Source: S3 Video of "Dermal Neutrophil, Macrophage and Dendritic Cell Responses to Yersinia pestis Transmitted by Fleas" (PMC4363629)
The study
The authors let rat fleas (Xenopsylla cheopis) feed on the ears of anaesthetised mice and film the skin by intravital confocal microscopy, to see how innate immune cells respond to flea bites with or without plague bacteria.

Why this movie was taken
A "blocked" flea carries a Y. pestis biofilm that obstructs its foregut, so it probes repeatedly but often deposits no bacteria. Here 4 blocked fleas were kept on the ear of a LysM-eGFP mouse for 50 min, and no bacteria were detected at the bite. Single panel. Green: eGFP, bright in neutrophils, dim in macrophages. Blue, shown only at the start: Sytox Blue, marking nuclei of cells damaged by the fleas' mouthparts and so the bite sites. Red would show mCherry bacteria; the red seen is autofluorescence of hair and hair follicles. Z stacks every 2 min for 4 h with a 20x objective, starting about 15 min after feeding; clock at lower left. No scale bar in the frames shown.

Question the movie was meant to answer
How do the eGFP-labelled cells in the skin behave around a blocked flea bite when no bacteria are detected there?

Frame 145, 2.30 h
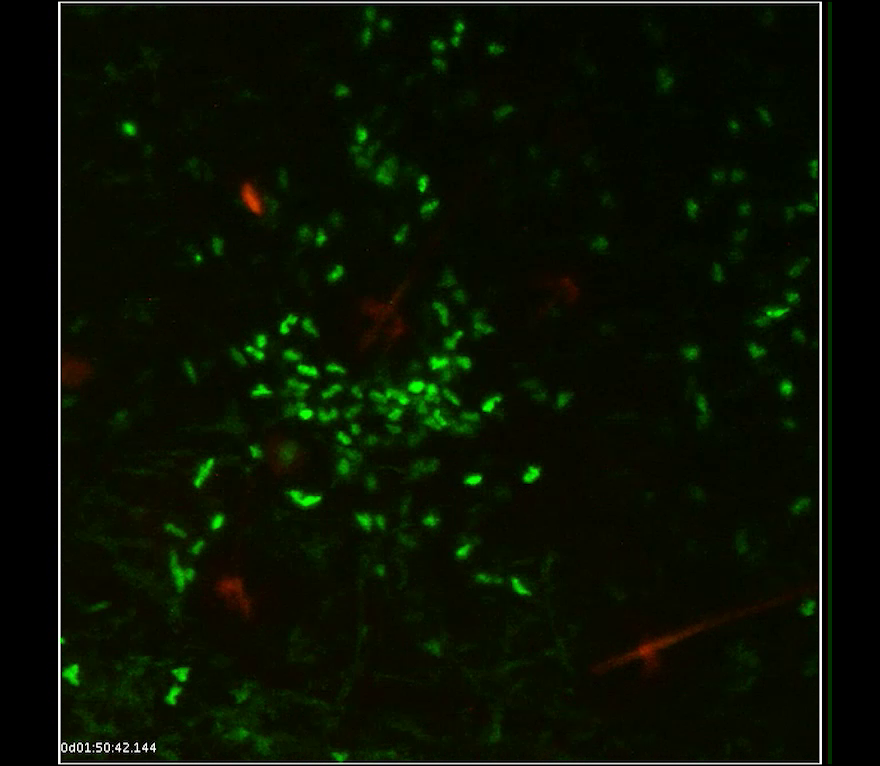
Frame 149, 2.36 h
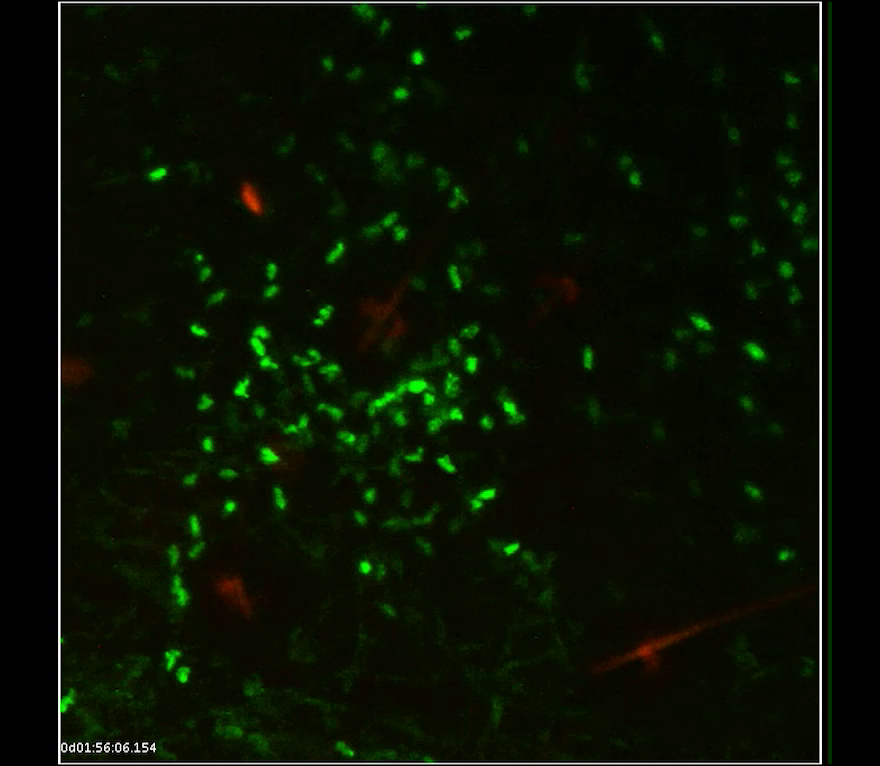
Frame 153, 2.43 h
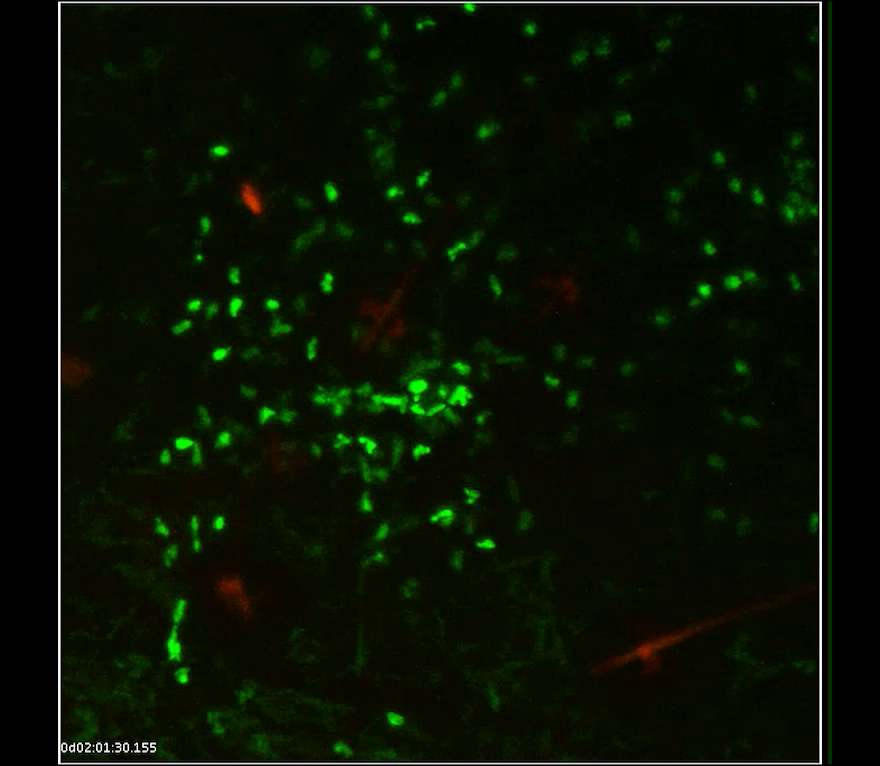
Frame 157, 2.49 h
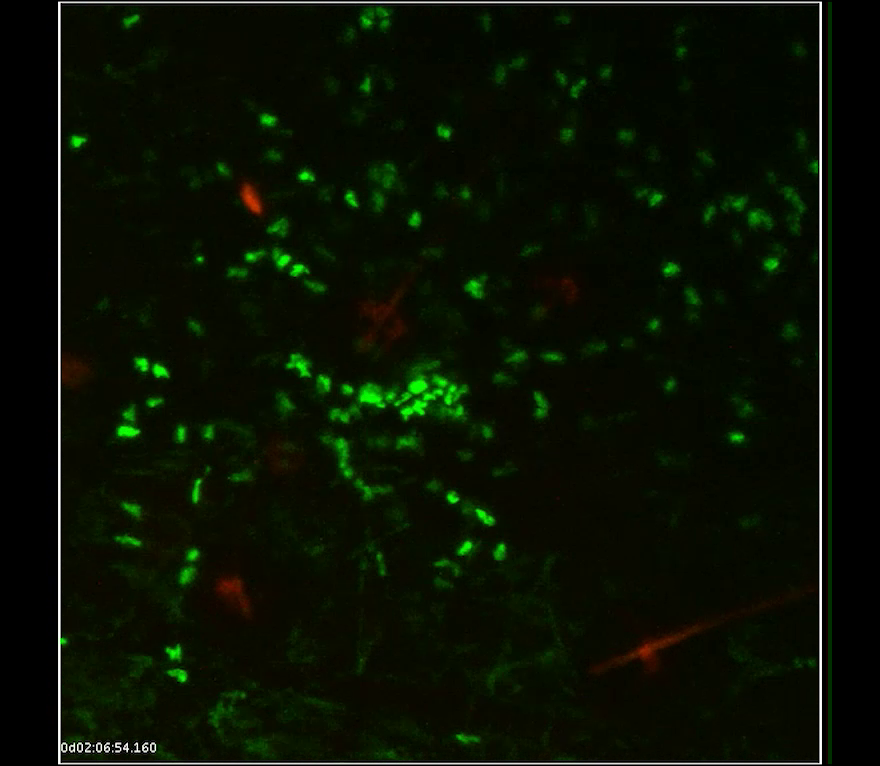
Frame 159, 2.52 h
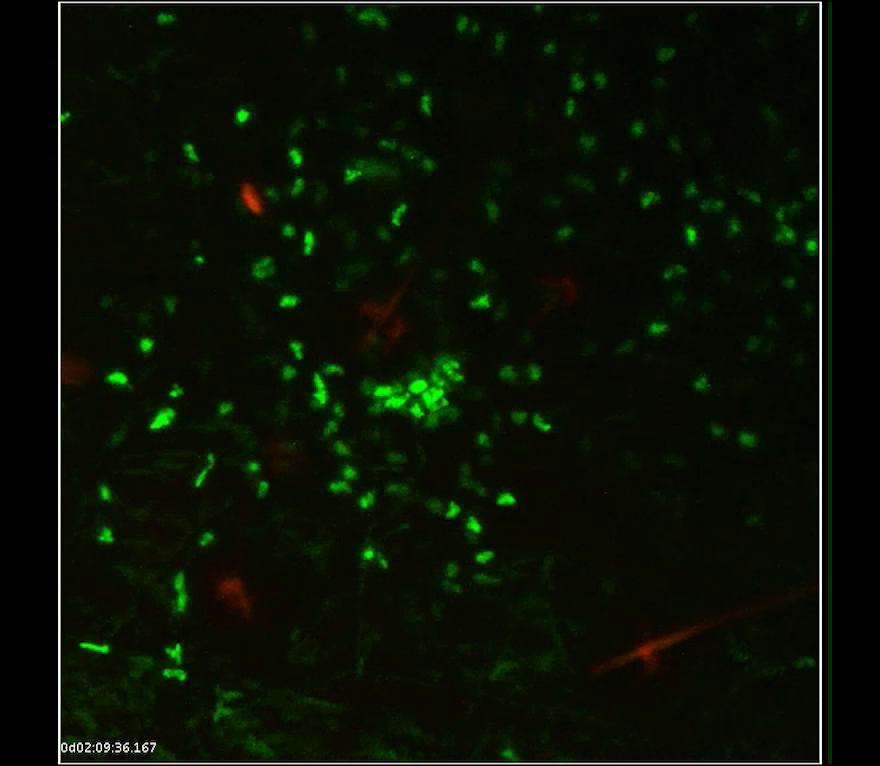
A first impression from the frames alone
One very bright rounded cell stays fixed for about 80 min and becomes the cluster centre. Seen: a rounded cell, larger and brighter than most neighbours, holds one place from about 86 min while neighbours turn over, until the solid mass hides it at about 175 min. Known: rounded, non-motile pioneer neutrophils precede swarms in zebrafish wounds (PMC8298094). Inference: it could be a pioneer, a firmly adherent neutrophil, two overlapping cells, or a macrophage made bright by engulfing eGFP-positive neutrophils. The last option is not raised in the notes and would give a macrophage a seeding role.

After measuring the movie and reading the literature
A stopped bright cell marks the later cluster
At one flea bite in mouse skin, one or two brightly labelled immune cells, probably neutrophils, stopped beside damaged tissue, stayed within a few micrometres for about an hour and a half while the bright spot enlarged, and ended up at the centre of a dense cell cluster; whether they caused the cluster was not tested.

What was not tested comes first. This is one event in one movie. In the one other movie where a comparable mass forms in view (S5), no long-lived founder precedes it. Cell identity, death, depth and cause cannot be tested in a flattened, saturated movie.

What is seen. At about 81 min two bright bodies lie side by side at a spot where no bright cell had stayed before, and within two or three images they form one rounded object. It is about 7 um from the centroid of the nearest group of damaged, Sytox-positive nuclei. From 86 min until the mass hides it at about 170 min it stays within about 2 um, and drift does not explain this. It holds high brightness for 33 consecutive images before the mass forms, against 13 for the next best site at that threshold.

The first reader missed that it enlarges. Its bright area stays near 97 px for about 27 min, then is about 145, then about 195, and later larger. The rest of the field does not change in this way. But growth is not smooth: there are dips, the display saturates, and no step was matched to a cell seen entering. 'One cell' is therefore not safe, and 'cell-by-cell growth' is only an inference. At about 168-176 min the surrounding cells gather on it and the saturated area rises from 352 to 851 px in about 11 min. The mass is first centred 14 px away and settles within 4 px.

What it probably is. Stopping, rounding, waiting and ending at the centre match the pioneer neutrophil described in zebrafish. The interval to the first size jump resembles the published lag, but that milestone was picked afterwards, and counting the second early spot as the first joiner removes the match. The main rival is that all these cells respond to the same damaged point, so that the first arrival has no special role. A macrophage founder is less likely, since the object arrives bright, although a faint body was near the site earlier. Macrophage uptake of neutrophils in bitten skin was filmed at 24 h, outside the swarm.

The source paper shows this experiment only at its start and end (Fig 3B) and as a score (Fig 2); in the text read it does not describe how the mass begins. The verdict is a single, real example of a known kind of behaviour in a new setting. The original z stacks, a neutrophil marker and a continuous death dye would decide its nature; ablation of the arrested cells would test its role.

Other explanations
1. Shared target: cells stick at one damaged point, which is the true focus, and the first arrival has no seeding role. About 27%. For: Sytox patch next to it; fixed in tissue; S5 mass forms by bacteria with no founder seen. Against: the spot stayed without an arrested bright cell for about 80 min although cells were nearby. Not excluded, and it can hold together with the best explanation.
2. Macrophage made bright by engulfing eGFP-positive neutrophils (first reader's option). About 10% as founder; some later growth could be engulfment. For: enlargement with a convex outline (solidity 0.94-1.00 when separable); a faint body lies near the site at frame 80 and the local mean rises to 37-44 at frames 76-80. Against: that signal fades to 15-27 by frames 84-88, and the object is bright from arrival as two joining spots. Macrophage uptake of neutrophils in bitten skin was filmed at 24 h and outside the swarm.
3. Dying neutrophil, debris or NET aggregate. About 5%. For: round, immobile, upper halo rising from 24-30 to about 100, although spread of a saturating object explains that too. Against: eGFP is kept.
4. Successive cells at one site, or display effect. About 3%. Against: no gap at 2.7-min sampling. A replacement within one interval, or cells at different depths, cannot be excluded without z.
5. Undetected bacteria inside it. Not excluded, no positive evidence: red at the core is about 7-17 and does not rise.

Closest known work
Nearest: PMC8298094 (opened): zebrafish tail wound; a single pioneer neutrophil stops, rounds and becomes the swarm centre; scouting 88 +/- 24 min, then 36 +/- 7 min to first joiner; pioneers excluded death dye and were not apoptotic. Same: arrest, rounding, central position. Different: replicated, tracked, identified. It cites mouse pioneers (Ng 2011; Lammermann 2013), which I did not open, so mouse skin itself is not new. Left as new: one example at a flea bite without visible bacteria, possibly two cells from the start, enlarging over about an hour before the mass.
PMC7660907 (opened): LysM-GFP mouse ear, sand fly bites; directed neutrophil swarming; macrophage uptake of neutrophils at 24 h outside the swarm. Same tissue and reporter; no founder cell in the passages read.
PMC7372224 (abstract only): swarms need mutual reinforcement of damage signalling at the wound core; bears on rival 1.
PMC9038224 (abstract only): review. PMC4177749 (opening of abstract only): flea saliva and immune response.

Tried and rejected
Sample drift: rejected (usable reference). General focus or gain change: rejected, other cells' areas steady. Slow succession of cells: not supported by kymographs and run test. Rising red signal: none.
Failed or limited: the neighbour-linking control crashed. The run test in other movies returned clumped or vessel-lodged cells, so a long run alone does not identify a founder, and it was invalid for S6 because key images were mis-detected. The opened-mask measure missed the object at frame 120 and merged it with neighbours at 176, 178, 184 and from 194. The a check output was cut after frame 168. No calls remain to repeat these.

